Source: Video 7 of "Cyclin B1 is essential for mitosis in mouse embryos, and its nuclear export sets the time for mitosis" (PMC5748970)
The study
The authors follow living preimplantation mouse embryos from crosses of Cyclin B1 +/− mice, cultured and filmed in a multiwell chip and genotyped afterwards, to ask what Cyclin B1 and its location in the cell do in cell division.

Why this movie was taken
Wee1 is a kinase that checkpoints need to hold back mitotic entry. Embryos were given the Wee1 inhibitor MK1775 at the first time point, when wild-type embryos had started the four- to eight-cell division. One blastomere was injected with H2B-RFP mRNA at the two-cell stage, so only part of each embryo has labelled chromatin. Three rows, labelled: top +/+ (wild type), middle and bottom −/− (two Cyclin B1-null embryos). Left: H2B-RFP in grey; right: apparently transmitted light with H2B-RFP overlaid in red. Spinning-disk confocal, 63× objective. Printed clock in hours:minutes, from 00:00 to 21:00 (top) or 21:50 (middle, bottom). No scale bar in the frames.

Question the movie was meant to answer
How do chromatin and cells behave after Wee1 inhibition, with and without Cyclin B1?

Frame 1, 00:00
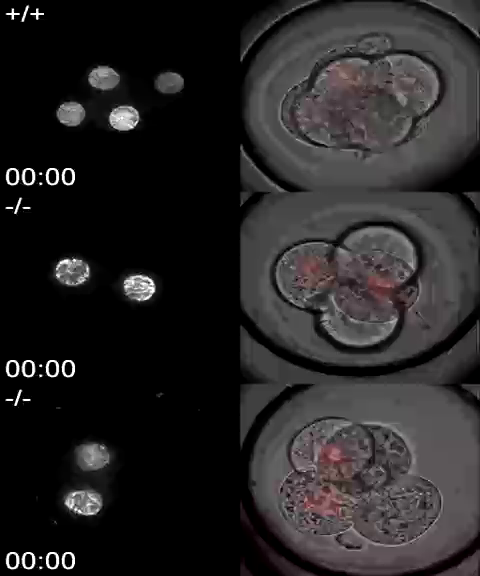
These are early mouse embryos, whose blastomeres cleave without growing inside the zona pellucida. Entry into mitosis normally requires Cdk1 bound to a cyclin, chiefly Cyclin B1. Wee1 restrains Cdk1 by inhibitory phosphorylation, mainly on tyrosine 15, and Cdc25 phosphatases remove that brake. MK1775 therefore asks whether the null blastomeres are held back by Wee1, for example through a checkpoint, or simply lack the cyclin needed to run mitosis. Other Cdk1 partners, such as Cyclin A2 or B2, might drive part of the programme once the brake is lifted.

At drug addition all the labelled cells are in interphase: H2B-RFP fills rounded nuclei, with no metaphase plates or separating chromosome sets. The wild-type embryo has four labelled nuclei, so the descendants of the injected blastomere have already completed the four- to eight-cell division. Each null embryo has two, among about four large blastomeres, so these cells have not made that division. Maternal Cyclin B1 probably carried them through the earlier cleavages. Their chromatin is coarser than the wild type's, with bright strands and patches around dark, probably nucleolar, spaces. That would fit G2 or the beginning of condensation, but one frame, with variable label levels, cannot separate the two.

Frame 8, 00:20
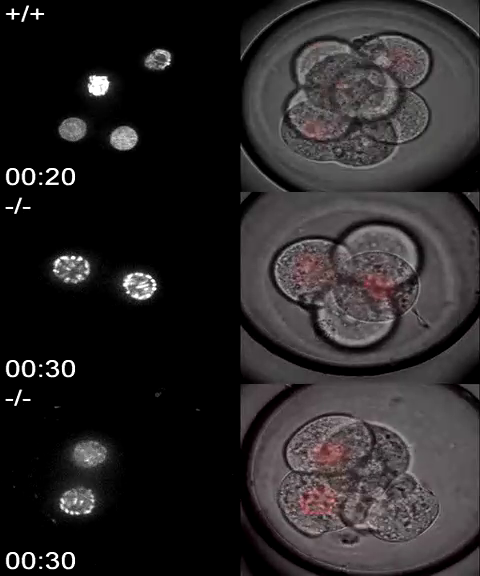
Two wild-type blastomeres are now entering mitosis, within 20 minutes of losing Wee1. One nucleus has collapsed into a compact, intense chromatin mass with an irregular edge, probably prometaphase, within a single 10-minute step. A second has coarse chromatin around a dark centre and is probably condensing, while the other two stay smooth and interphase-like. If these cells had only recently divided, this entry is premature: Cdk1 without its tyrosine 15 brake could fire as soon as enough cyclin is present. The uneven response probably reflects different cell-cycle positions.

In the null embryos, by 00:30, chromatin in three of four labelled nuclei is resolved into bright clumps, many lining a still-round nuclear outline. This looks like prophase with the envelope probably intact, and favours early condensation over plain G2 at 00:00, though poorer image detail then exaggerates the change. Because the clumping was already present, it cannot be credited to MK1775. These cells may condense chromatin without Cyclin B1, yet none has gathered its chromosomes into a compact mass.

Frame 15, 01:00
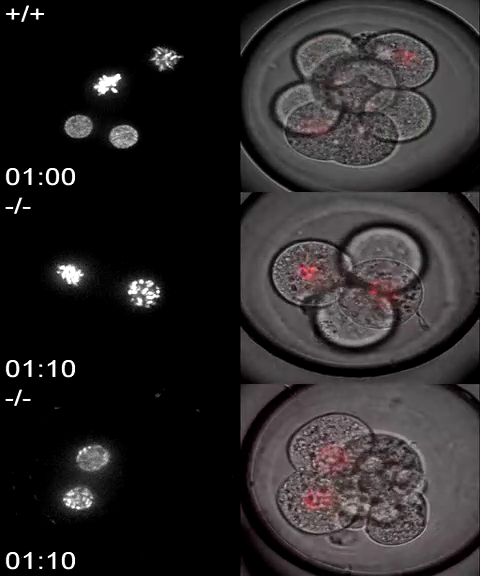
A Cyclin B1-null blastomere has now gone beyond prophase. In the first null embryo, one cell kept its condensed chromatin around the nuclear rim until 00:40, then by 00:50 gathered it into a compact, ragged mass, so its envelope has probably broken down and spindle microtubules are likely capturing chromosomes. Its sister's chromatin has separated into distinct thick clumps, still spread over the old nuclear area. Another cyclin, such as A2 or B2, could be supplying enough Cdk1 activity once Wee1 is blocked; residual maternal Cyclin B1 is an alternative, and without an untreated null embryo here the drug's role is unproven.

The second null embryo's labelled cells lag: one nucleus stays clumped, while the other is only gaining bright patches at its rim. Its unlabelled side is already changing, however. One large unlabelled blastomere began shedding rounded lobes at 00:30–00:40 and the region has become a cluster of small lobes by 01:00. Unscheduled cortical contraction, perhaps in a cell leaving mitosis, would fit, but its chromatin is unlabelled and damage is equally possible.

In the wild type, the condensing cell has formed a rosette with chromosome arms pointing outward, typical of prometaphase. The earlier entrant still lacks a tight metaphase plate after 40 minutes, so alignment is incomplete. The other two nuclei remain in interphase, so losing Wee1 activity does not force immediate mitosis.

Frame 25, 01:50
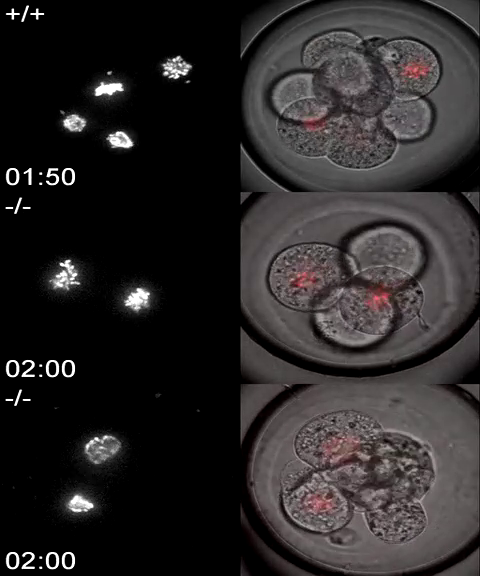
All four labelled wild-type blastomeres have now been driven toward mitosis. The two interphase nuclei turned granular, brightened at the rim, then shrank into compact masses by 01:50, one still ring-like, so their envelopes have probably broken down. Losing Wee1 therefore acts on these cells after a delay of about 90 minutes, perhaps while cyclin builds up. The first entrant has drawn most chromosomes into a plate-like bar, but small pieces lie off it, and the second remains a rosette with stray pieces. Such pieces may be unaligned chromosomes, or fragments if DNA was still incompletely replicated.

Three of four labelled null blastomeres have also gathered their chromosomes, so prometaphase-like progress is not confined to one cell. In the first null embryo, the leading cell's mass briefly elongated, then loosened into scattered chromosomes, suggesting that alignment is unstable. In the second, the compacting cell has rounded up, as mitotic cells do, while its neighbour remains clumped at the nuclear rim. No labelled cell has separated its chromosomes.

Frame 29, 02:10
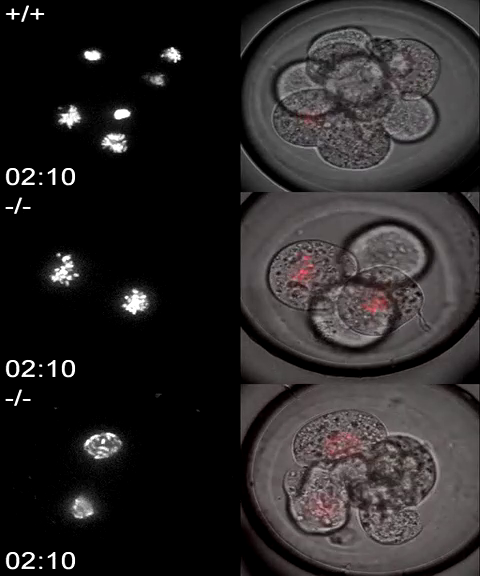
Two wild-type blastomeres have entered anaphase, so without Wee1 activity they can still satisfy or bypass the spindle checkpoint, activate APC/C and cleave cohesin. The first entrant's plate split into two sets by 02:00, which by 02:10 are smooth, compact and far apart, as in telophase. The second cell's chromosomes separated in the last 10 minutes. Its earlier rosette was therefore probably, at least latterly, a plate viewed end-on rather than simple prometaphase. The two late entrants have formed rosettes of radiating chromosomes.

The null blastomeres show no separation. In the first null embryo, both cells keep condensed chromosomes scattered as discrete rods and clumps, so alignment still fails although condensation holds. In the second, the lagging nucleus has resolved thicker clumps within a smooth outline, probably late prophase. Its neighbour's compact mass has loosened into a dimmer ring while the cell became irregular and lobed. It may be leaving mitosis without segregating chromosomes, though blebbing damage or refocusing could contribute.

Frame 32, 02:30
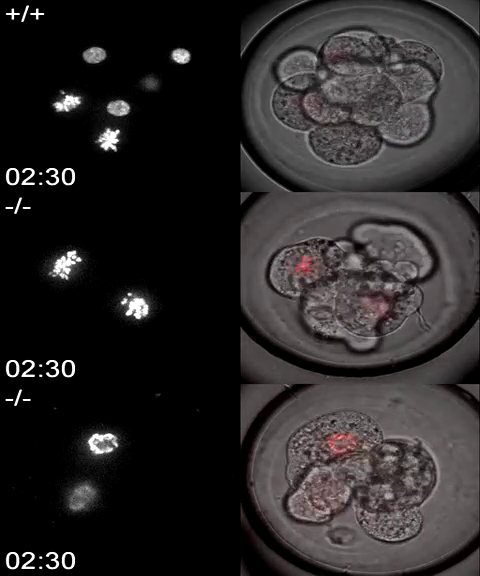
The wild-type blastomeres that segregated their chromosomes are now leaving mitosis. The first pair of daughter sets swelled from smooth, compact masses at 02:10 into rounded, textured nuclei by 02:30. In the second division, one set tightened and then became a nucleus, while its sister is too faint to judge. Falling Cdk1 activity and phosphatases probably let chromatin decondense and envelopes reform, so without Wee1 activity these cells still complete exit. The two late entrants keep condensed, incompletely aligned chromosomes.

The null blastomeres diverge. In the first embryo, both labelled cells still hold scattered chromosomes, one set now in a loose oblique band, without separation, while unlabelled neighbours bulge and deform. In the second, the lagging nucleus contracted into a ragged, bright ring, probably at envelope breakdown, so all four labelled null cells have now reached a prometaphase-like state. Its neighbour's chromatin became a single dim, diffuse mass as the cell grew two-lobed. This strengthens exit without segregation, perhaps with abortive furrowing, although defocus or damage remains possible.

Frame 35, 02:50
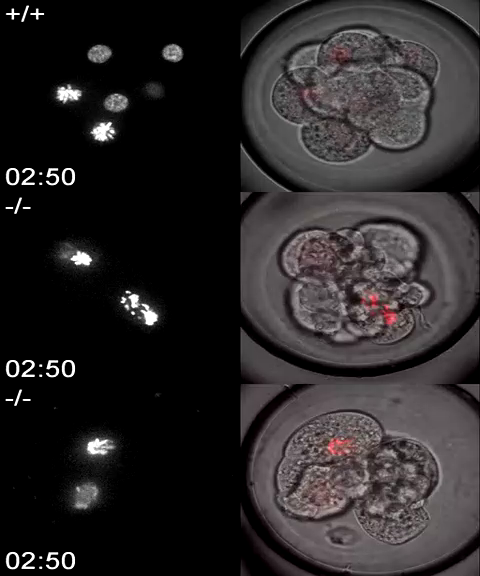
Both labelled blastomeres in the first Cyclin B1-null embryo now seem to be pulling their chromosomes apart, though raggedly. In one, the loose band contracted into a compact clump while a dim patch appeared beside it, already present at 02:40. That patch may be a second chromosome set out of focus. In the other, the scatter stretched into a dense mass and a looser group of separate pieces, with bits strung between. This could be disordered anaphase, triggered before alignment was complete, but spindle distortion could also drag unseparated chromosomes apart. At the same time the contractile cortex has become active throughout this embryo: its blastomeres, labelled and unlabelled, were round at 02:10 and by 02:50 have thrown out lobes and small fragments. Cortical contraction on mitotic exit, poorly coupled to the spindle, is a likely reason, though drug toxicity is not excluded.

In the second null embryo, the late entrant's ring opened into a bundle of chromosomes with arms trailing to one side, suggesting spindle capture with uneven pull. Its neighbour's faint chromatin regained patches at its edge, consistent with a misshapen re-forming nucleus, though focus could contribute.

The two late wild-type cells remain rosettes about an hour after compacting; these may be plates seen end-on or still aligning. The segregated daughters keep rounded interphase nuclei.

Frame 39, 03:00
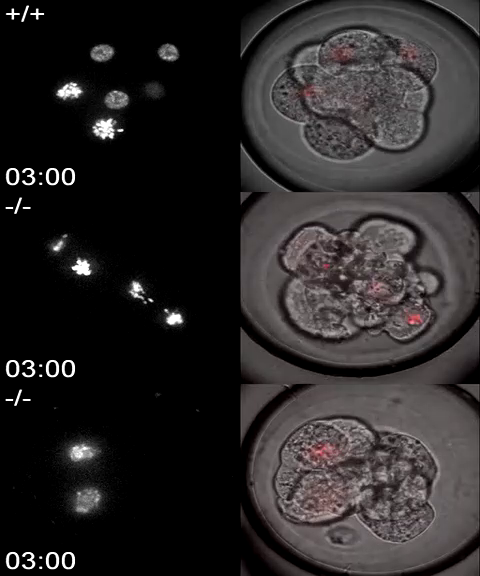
Both labelled blastomeres of the first Cyclin B1-null embryo have now pulled their chromosomes into two groups, which favours disordered anaphase over simple spindle distortion. One cell's scatter has become two well-spaced masses of similar H2B signal, with lagging pieces trailing from each toward the other. In the other cell, the dim patch has resolved into a second group with roughly a third of the signal of the compact clump, so that split looks unequal, though part may lie out of focus. Under Wee1 inhibition, these cells therefore probably activate APC/C and cut at least some cohesin without reliable alignment. Merotelic attachments or incompletely resolved DNA could explain the laggards.

In the second null embryo, the late entrant stays in mitosis: its chromatin remains a bright, ragged mass with a short tail, only slightly dimmer than at 02:50 and without separation. Its neighbour's chromatin keeps a dim, patchy, nucleus-like form, still consistent with exit without segregation.

The late wild-type cells stay condensed and unsegregated, one with a stray chromosome or fragment beside its rosette.

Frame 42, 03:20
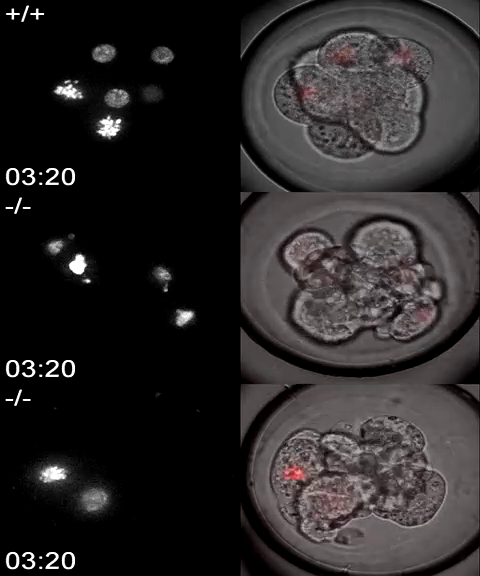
The first Cyclin B1-null embryo is now leaving mitosis after its ragged segregation. In one pair, the mass with trailing pieces became dim and diffuse by 03:10 with a small tail left behind, while its partner fused into a smoother clump. In the other pair, the smaller group has softened, but the larger remains dense and bright with a fragment beside it, so the sets are not decondensing together. The paired masses now seem to lie in separate rounded or lobed cells, suggesting furrowing between them. The left-out pieces could become micronuclei.

In the second null embryo, the late entrant keeps sharp, bright chromosome rods, so it remains in mitosis without segregation about 50 minutes after its chromosomes gathered. Its cell and the surrounding blastomeres have nevertheless begun to throw out lobes since 03:10, so cortical contraction here does not wait for this cell's chromosomes to separate. Its neighbour keeps a dim, rounded, nucleus-like outline, which still favours exit without segregation.

The two late wild-type cells are still condensed and unsegregated about 90 minutes after compacting, perhaps held by the spindle checkpoint, while the earlier daughters stay in interphase.

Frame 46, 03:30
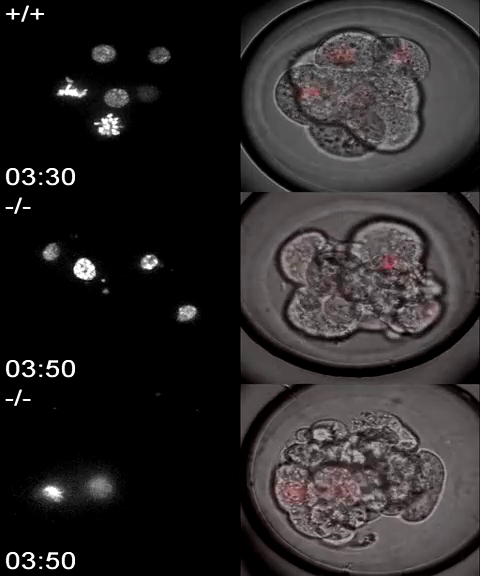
The first Cyclin B1-null embryo has now completed mitotic exit: by its own clock of 03:50, all four chromatin masses are rounded nuclei with dark, probably nucleolar, spaces. The largest mass, which lagged at 03:20, was already rounding at 03:30, so its delay was short. The two divisions differ in outcome. One pair has nearly equal size and H2B signal, so its bulk chromatin was shared about evenly despite the laggards. In the other, one nucleus has about three times its sister's signal and nearly twice its area, as expected of unequal sets, although the weaker sister may lie partly out of focus. Small bodies remain outside the largest nucleus, probably lost chromosomes or fragments forming micronuclei. These null cells can therefore run mitosis through to nuclear reassembly under Wee1 inhibition, but without reliable segregation.

In the second null embryo, the late entrant's chromosomes tightened into a compact mass, then dimmed without visible separation. Exit is possible, but both its chromatin and its neighbour's are blurred. The surrounding blastomeres have become crowded with lobes and small fragments, suggesting disordered cortical contraction or damage.

In the wild type, whose clock reads only 03:30, one late rosette has become a bar with protruding pieces, probably a plate turning edge-on with incomplete alignment. Neither late cell has segregated.

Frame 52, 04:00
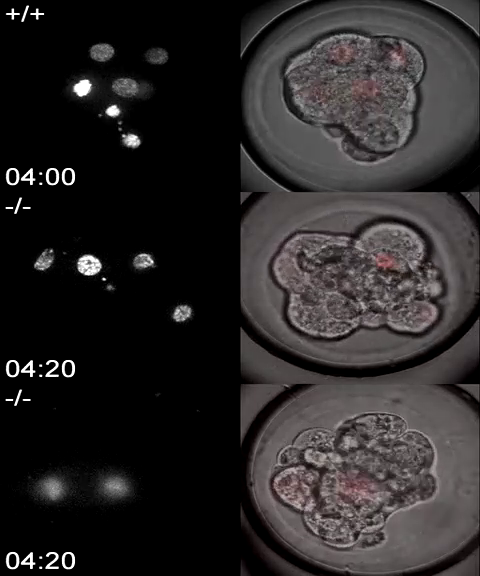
One of the late wild-type blastomeres has now entered anaphase, about two hours after its chromosomes compacted, so its delay in mitosis was not permanent. Its rosette split into two sets by 03:50, and these moved further apart by 04:00 with beads of chromatin strung between them and a fragment left to one side. Lagging chromosomes or broken, incompletely replicated DNA could explain these pieces. Wild-type cells without Wee1 activity therefore also missegregate, so the ragged division in the null embryo cannot be blamed on missing Cyclin B1 alone. The other late cell drew its scattered chromosomes into a dense, smooth mass; this could be collapse without segregation, or anaphase seen along the spindle axis.

The first null embryo stays in interphase, with four nuclei, one of them oversized, and persistent small bodies, which fits micronuclei. In the second, the late entrant's chromatin faded into a diffuse patch like its neighbour's, with no visible separation. Exit without segregation remains likely, but blur prevents proof.

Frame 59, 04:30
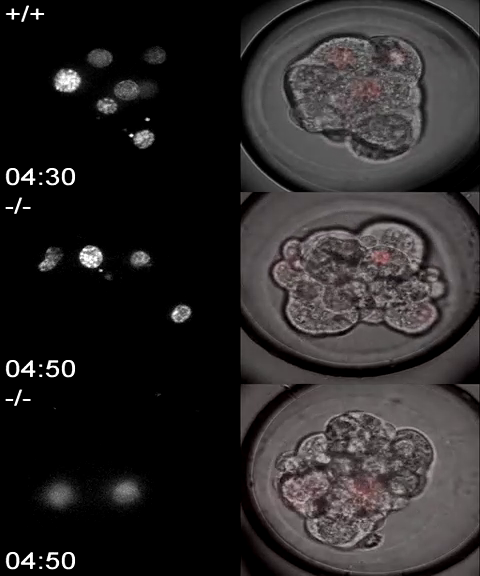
The last two wild-type blastomeres have left mitosis, so all four labelled cells are now back in interphase, but one apparently without dividing its chromosomes. Its dense mass rounded by 04:10 and swelled into a single bright, textured nucleus by 04:30, with nearly twice the area of the neighbouring division's daughter nuclei. Its H2B signal never halved: it is now at least as high as in the same cell's interphase nucleus, whereas each daughter of the neighbouring division carries well under its mother's signal. Seven main nuclei are visible, as expected from three divisions and one failure. This favours collapse without segregation and probably a tetraploid nucleus, though a sister set hidden along the axis remains possible. The ragged anaphase has ended in two rounded nuclei, with small bodies left outside them, probably micronuclei from lagging or broken chromosomes.

In the first null embryo, the nuclei remain in interphase with their small outlying bodies. One elongated nucleus has become pinched into two lobes, and small lobes have budded at the cell margins, suggesting cortical contraction or fragmentation. The second null embryo's two chromatin patches stay blurred and unchanged, amid crowded, lobed cells. The wild-type blastomeres remain comparatively smooth.

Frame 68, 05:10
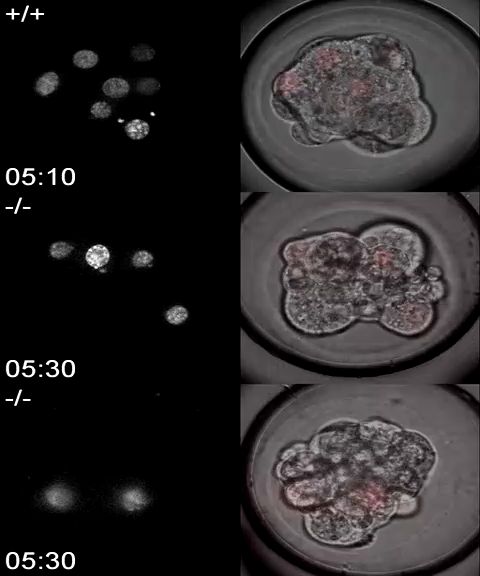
All resolvable nuclei stay in interphase, and their chromatin is settling. The wild-type blastomere that apparently failed to segregate lost its bright, clumped chromatin texture: its nucleus became lopsided by 04:50, then by 05:10 dimmed to about its neighbours' level and is no longer clearly larger. Its H2B signal fell by more than half in 30 minutes while neighbouring nuclei barely changed, which is too much for decondensation alone; the cell shifted and blurred on the way, so most of the fall is probably loss of focus. It therefore says little about DNA content, and the tetraploid reading rests on the frames before it. Two bright bodies persist beside the ragged division's daughter nucleus, which supports micronuclei. Wild-type cell borders look flatter, perhaps early compaction through E-cadherin adhesion.

In the first null embryo, the pinched nucleus relaxed into a single oval by 05:00 on its clock, as nearby marginal lobes smoothed away. That deformation was therefore transient, probably cortical contraction squeezing the nucleus rather than lasting fragmentation there, although small lobes persist on the opposite side. A small body now lies against the largest nucleus. The second null embryo's cells keep changing shape, while blurred chromatin shows no clear new mitosis.

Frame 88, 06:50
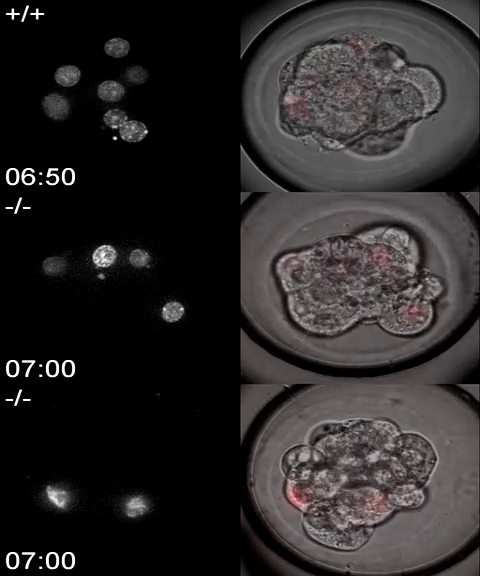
The wild-type and first null embryos remain in interphase, with no new mitosis among their labelled cells despite continued Wee1 inhibition. Removing the tyrosine 15 brake therefore does not keep these cells cycling continuously; they probably must first rebuild cyclin and replicate DNA. The brightest wild-type nucleus grew and its coarse chromatin evened out, as expected of interphase decondensation. It drew up against a neighbouring nucleus until they touched in projection; a shared, undivided cytoplasm is possible, but so is overlap. Its small bodies persist, as does the one near the first null embryo's largest nucleus, supporting lasting micronuclei.

In the second null embryo, one diffuse chromatin patch sharpened into a bright wedge between 05:40 and 06:00 on its own clock, along the embryo's outer margin, as nearby lobes rearranged. It then held a broadly similar form for an hour without separating. Nuclear squeezing by the cell cortex or pyknosis in a dying cell would fit better than progressing mitosis, though movement into focus probably contributes.

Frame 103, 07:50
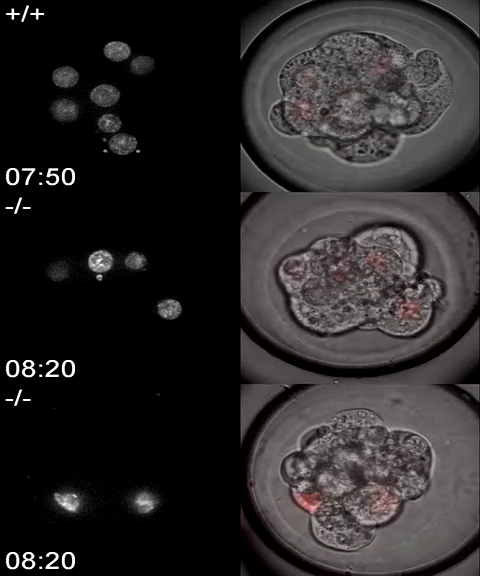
The labelled cells of all three embryos remain in interphase or a stalled state, with no new condensation or segregation. In the wild type, the two nuclei that touched in projection have moved apart, with a clear gap by 07:40. They were therefore not fused, though a shared cytoplasm is not excluded. Three small chromatin bodies stay around them, as expected of micronuclei that are neither reincorporated nor quickly degraded.

Wild-type blastomeres are changing shape more than their nuclei: from 07:10 several spread against one another and their upper boundaries merged into a smoother outline, while small rounded lobes remained outside. This strengthens the case for early compaction, probably through E-cadherin adhesion and cortical tension, although a transmitted-light focus shift contributes.

The first null embryo keeps its four nuclei, one oversized, and its micronucleus-like body. In the second, the wedge-shaped chromatin has persisted for over two hours without separating, further favouring a deformed or dying nucleus over mitosis, while surrounding lobes keep rearranging.

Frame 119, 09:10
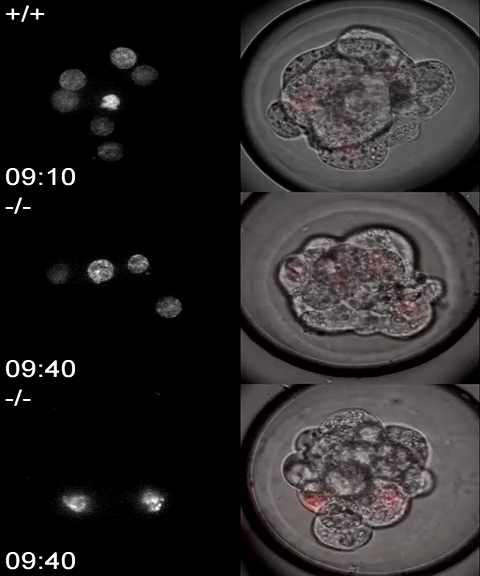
A wild-type blastomere has entered a second mitosis under continued Wee1 inhibition, while the other six labelled nuclei stay in interphase. It is a daughter of the first entrant, whose chromosomes separated into two compact sets at 02:00, and not the cell that failed to divide. Its nucleus was round and finely textured until 08:30, shrank and brightened within a smooth outline by 08:50, then became a compact, ragged mass by 09:10, suggesting prophase followed by envelope breakdown and prometaphase. Entry therefore came nearly seven hours after its own anaphase, which fits the idea that cyclin must first build up. That is short beside the roughly 9–12 hours that the eight-cell stage took in a wild-type embryo of a companion movie, so DNA replication may be incomplete. The surrounding cell may be rounding, but focus also shifted. Lobes again protrude from the embryo's surface, so the earlier smoothing was not stable compaction.

The null embryos show no comparable entry. In the first, the micronucleus-like body has come to lie against or over the largest nucleus; fusion cannot be told from overlap. In the second, the wedge has softened and its neighbour gained bright spots, without separation; deformation, degeneration or refocusing could explain this.

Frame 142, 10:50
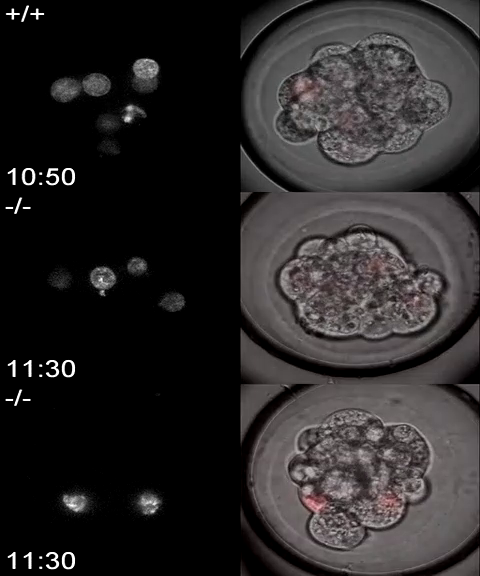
The wild-type blastomere in its second mitosis is failing to align its chromosomes and has not visibly segregated them about 100 minutes after they compacted. The ragged mass broadened by 09:30, loosened into clumps by 10:00, and by 10:20 had left a bright piece lying apart. It then became a curved, uneven band, dimmer by 10:50, with no two matching sets. Unstable kinetochore attachments could hold it at the spindle checkpoint. Because this cell came from a division that separated into two sets, surplus chromosomes from the failed division elsewhere cannot be the reason. Premature entry with damaged or under-replicated DNA is likelier: its mother already had small chromatin pieces off the plate, and Wee1 also protects replicating DNA in cultured human cells (PMC10245586). The other six labelled nuclei remain in interphase, so re-entry is not synchronous.

The null embryos still show no second mitosis. In the first, the small body has re-emerged beside the largest nucleus, so it apparently overlapped rather than fused, though a nuclear bleb is possible. The second's misshapen chromatin is essentially unchanged, consistent with stalled or degenerating nuclei.

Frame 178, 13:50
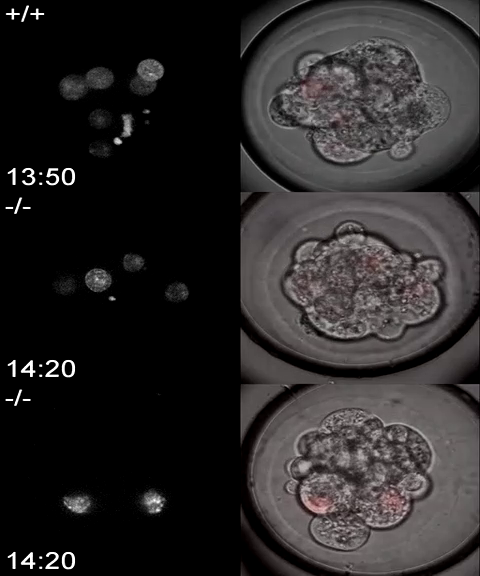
The wild-type blastomere in its second mitosis is still held there about 4 h 40 min after its chromosomes compacted, so it condenses and moves chromosomes but cannot finish aligning them. Its main mass alternated between compact and elongated while pieces shifted around it. By 13:50 most chromatin forms a narrow bar, probably an edge-on metaphase plate, with a bright piece at one end and two small ones to the side. Unattached chromosomes could sustain the spindle checkpoint; acentric fragments or recondensed micronuclei could explain some pieces. The other six nuclei remain in interphase.

In the first null embryo, the small body moved clear of the largest nucleus by 13:30 on its own clock, so it is a separate micronucleus-like body, not a bleb. In the second, the cell holding the wedge rounded out and its chromatin broadened into a mottled oval, favouring relaxed cortical squeezing over pyknosis. Neither null embryo shows a clear second mitosis.

